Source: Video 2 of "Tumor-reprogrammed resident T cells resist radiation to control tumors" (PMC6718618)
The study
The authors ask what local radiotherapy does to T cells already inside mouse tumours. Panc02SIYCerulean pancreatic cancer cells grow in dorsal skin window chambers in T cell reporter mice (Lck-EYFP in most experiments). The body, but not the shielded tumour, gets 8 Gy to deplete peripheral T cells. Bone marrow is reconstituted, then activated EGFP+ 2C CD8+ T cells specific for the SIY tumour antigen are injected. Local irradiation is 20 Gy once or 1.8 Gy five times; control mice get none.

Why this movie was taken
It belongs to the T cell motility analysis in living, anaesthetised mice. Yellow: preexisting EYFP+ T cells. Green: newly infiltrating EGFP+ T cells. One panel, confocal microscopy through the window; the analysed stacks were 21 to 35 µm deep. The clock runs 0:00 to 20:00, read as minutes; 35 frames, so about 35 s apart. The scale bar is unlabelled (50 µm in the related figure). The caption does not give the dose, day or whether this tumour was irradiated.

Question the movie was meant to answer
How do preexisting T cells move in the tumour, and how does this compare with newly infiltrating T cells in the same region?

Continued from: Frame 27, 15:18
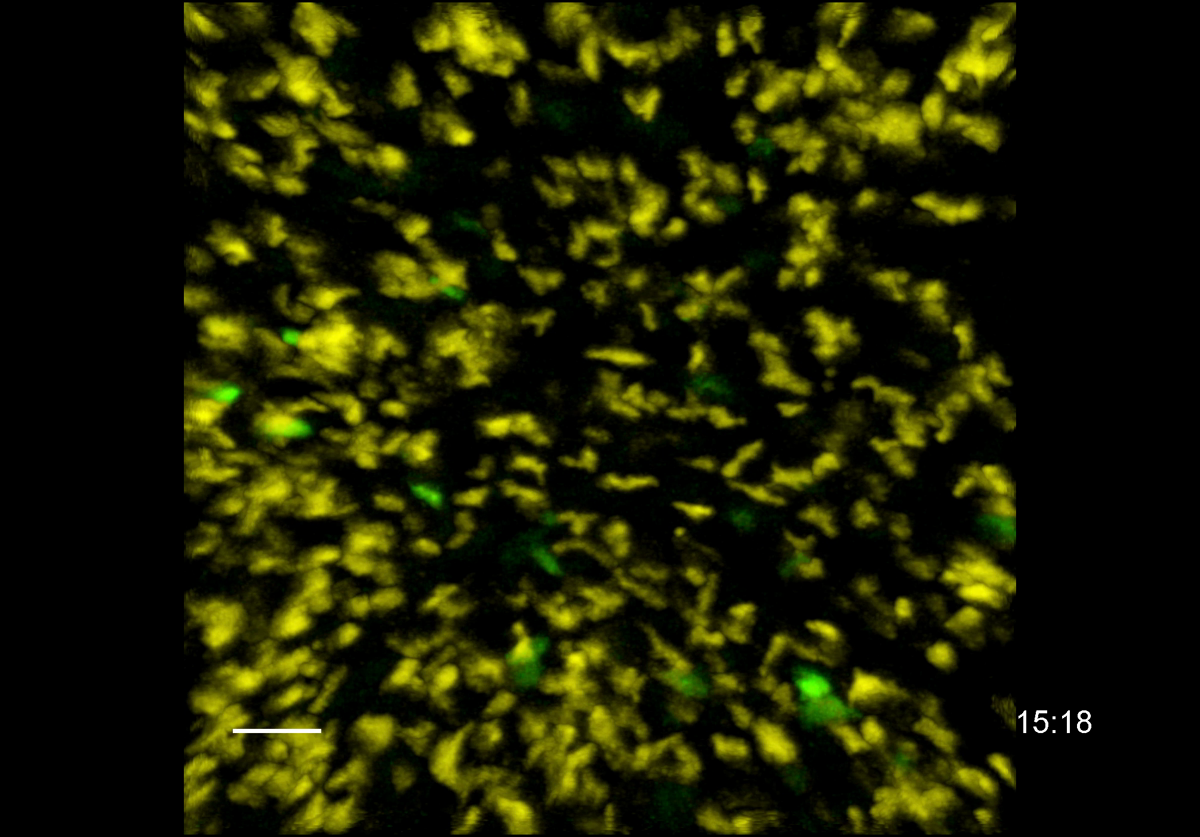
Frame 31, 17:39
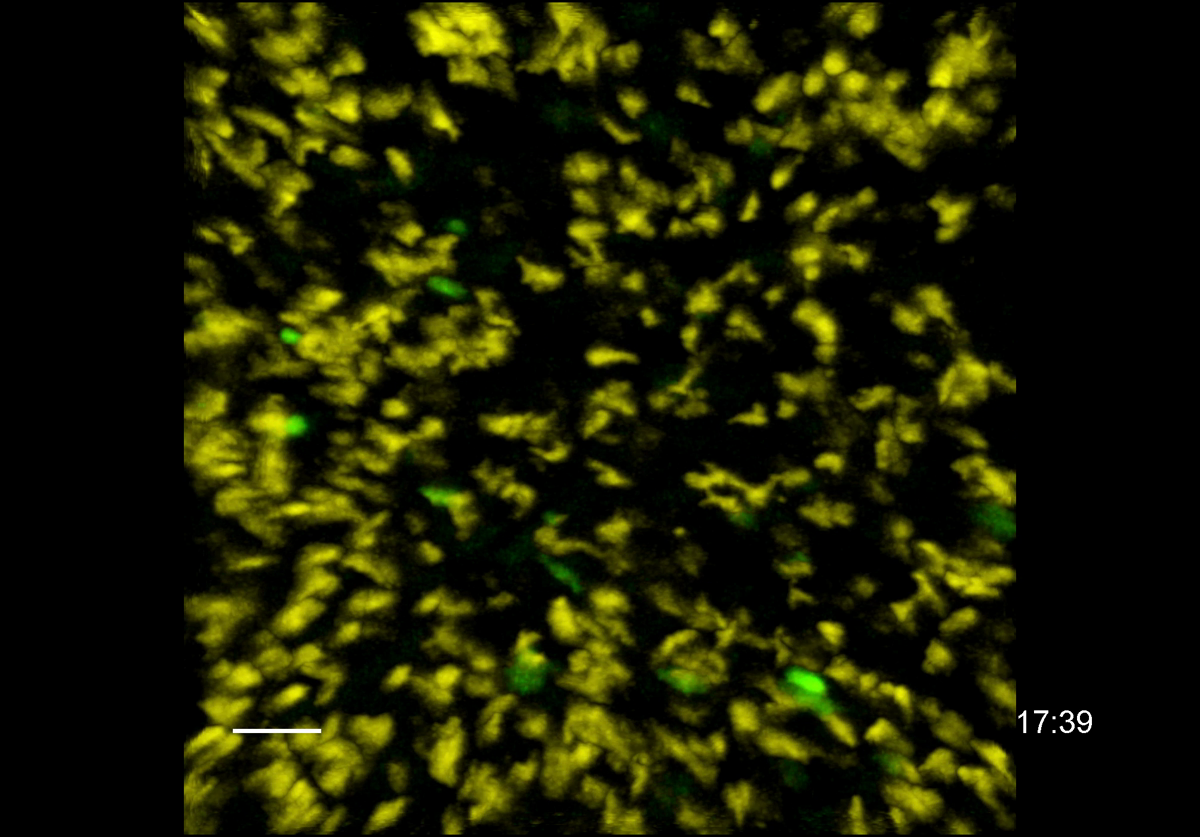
The travelling newcomer appears to leave the observed volume, while its anchored EGFP+ neighbours stay. It holds still until 15:53, stretches and creeps toward the left edge by 16:29, is faint at the border by 17:04 and is gone by 17:39, so its stall was again temporary. The steadily gliding newcomer right of centre also dims as it moves on, probably sinking out of focus, and is barely detectable by 17:39. The lower anchored neighbour rounds up beside its EYFP+ companion without travelling, probably through cortical myosin contraction. The newcomer that had slid clear gains only a few micrometres, and the crowded lower-right pair stays together while the brighter cell elongates. Elongation alone is therefore not a reliable sign of crawling.

Preexisting T cells rearrange more visibly. The compact EYFP+ group beside the round newcomer loosens from 16:29 toward a second group, which opens into a ring by 17:39. Separate bodies near the centre meanwhile form a branched chain. These clusters are thus transient gatherings of motile cells, though local crowding or attractant cues cannot be separated here.

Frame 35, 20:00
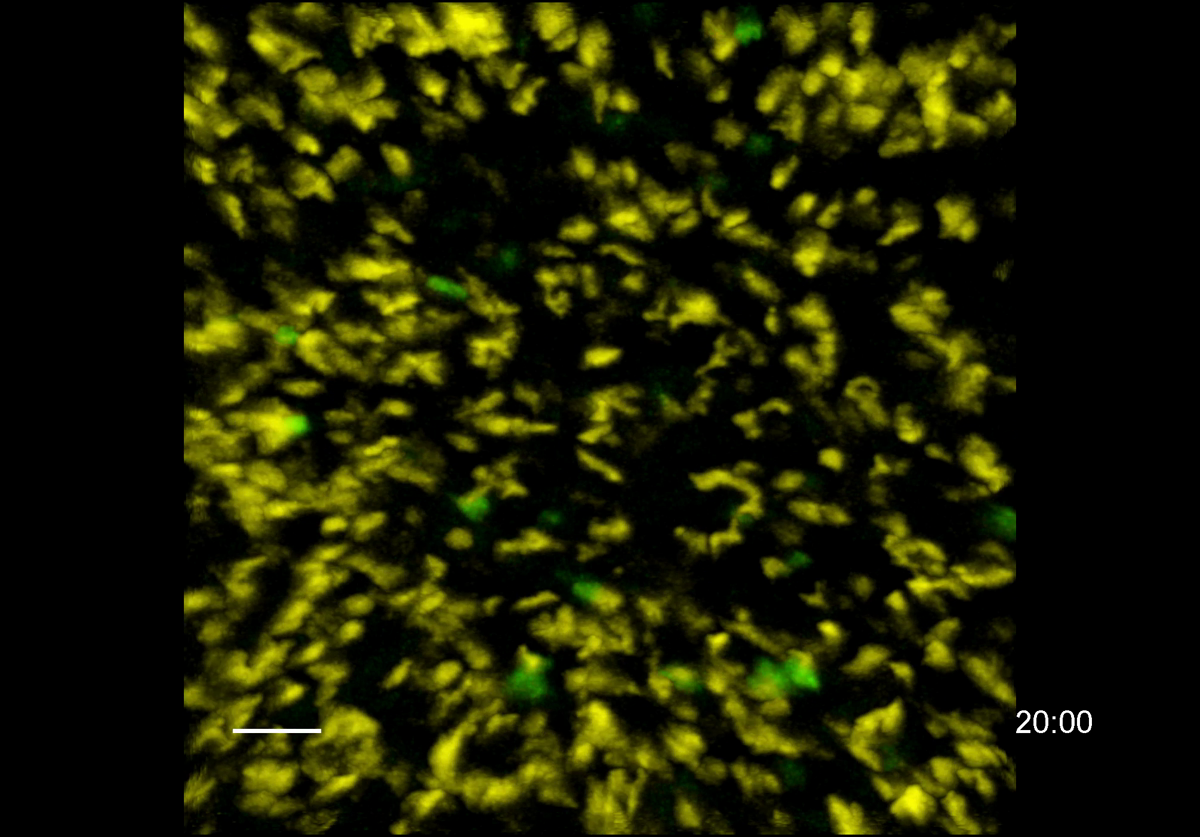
Both T cell generations end the movie as they began, with individual cells switching between crawling and arrest. The newcomer that had slid clear resumes crawling alongside its EYFP+ neighbours, creeping until 18:50 and then quickening to roughly 12 µm/min, for just over 20 µm overall. Another EGFP+ cell nearer the centre slides about 14 µm by 18:50, then nearly stops and plumps up against an EYFP+ body, probably as contraction overtakes protrusion. The three bright newcomers in the left half barely move, and one stays elongated throughout, again separating shape from travel. In the lower-right pair, the dimmer signal shifts to the other side of the bright cell, so their partnership was probably not a firm bond. A new EGFP+ cell shows up at the top border by 19:25, from outside the imaged area or from depth.

Among preexisting T cells, the EYFP+ ring in the left half disperses, the branched chain becomes an arc, and a gap opens among lower cells. They are clearly motile, but their crowding means that comparing their speed with the newcomers' requires tracking in three dimensions.

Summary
Preexisting EYFP+ T cells and newly infiltrated, SIY-specific EGFP+ T cells share one crowded tumour region, and both alternate between crawling and arrest. Established cells reshape and change neighbours within minutes. Groups loosened and regathered, including a ring near 5:18 that resolved by 5:53 and another that opened by 17:39 and dispersed by 20:00. Many plump cells at the lower left meanwhile stayed put.

One newcomer showed the stop-and-go pattern best. It slid at about 10 µm/min until 4:42, stalled, branched at 7:04, then polarised and reached about 15 µm/min by 9:25. It slowed, restarted near 12:21, stalled again and left the view by 17:39. A dimmer newcomer right of centre instead glided about 60 µm from 9:25 to 16:29 at 8–11 µm/min, then faded. Others barely travelled in 20 minutes, so tissue drift does not explain the movement. In antigen-bearing Panc02 window-chamber tumours, wild-type transferred CD8+ cells averaged about 4.8 µm/min, and antigen raised the fraction of time arrested (PMC9913970). Actin protrusion and myosin contraction would produce these shapes, though neither protein is labelled. Antigen contact, adhesion or tight gaps could cause the pauses, but none was shown. Distances assume a 50 µm bar.

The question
This movie answers the question partly. Preexisting T cells are motile: their arrangement changes substantially between 0:00, 4:42, 11:11 and 20:00, while some hold position. Newcomers in the same region are equally mixed, with travellers at 4:42, 9:25 and 20:00 beside cells anchored from start to finish. The two patterns also turn over at similar rates: correlation with their own earlier arrangement falls to 0.60 for EYFP and 0.65 for EGFP after 2.4 min, and to 0.42 and 0.45 after 4.7 min. This measure mixes travel with shape change, but gives no sign that preexisting cells are the more static group here. Which is faster cell by cell remains unresolved: EYFP+ cells are too crowded to follow individually by eye, newcomers are few, and cells move in depth. A speed comparison needs three-dimensional tracking across several tumours. Any radiation effect is untestable here because the treatment is not stated.

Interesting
1. Several newcomers, including the round cell near the left edge, stay anchored for 20 minutes while neighbours churn. They may be recognising SIY, or be adherent, trapped or unhealthy. Anchoring is clear; its cause is uncertain. A calcium reporter, a viability marker and antigen-negative tumours would separate these.

2. Preexisting T cells form short-lived rings and arcs; at 20:00 an arc near the centre and a ring below surround unlabelled spaces. They might be moving around tumour nests, vessels or macrophages, or only overlapping in depth. The patterns are visible; a biological organiser is speculative. Imaging Cerulean, vessels and macrophages in three dimensions would test it.

3. Mobility varies with place and between recordings. After 4.7 min the lower-left EYFP+ pattern keeps a correlation of 0.54 with itself, against 0.31–0.41 elsewhere. In the study's other movie both generations are more static over the same interval (0.67 for EYFP, 0.87 for EGFP). Local matrix, antigen, T cell state or treatment could set this; the condition of neither recording is known to me. The parallel look at the lower left is not a clue, because cells point outward near the edges in both movies, as perspective viewing would produce. Second-harmonic collagen imaging with tracking, then CD4, CD8 and CD103 staining of the same region, would help.

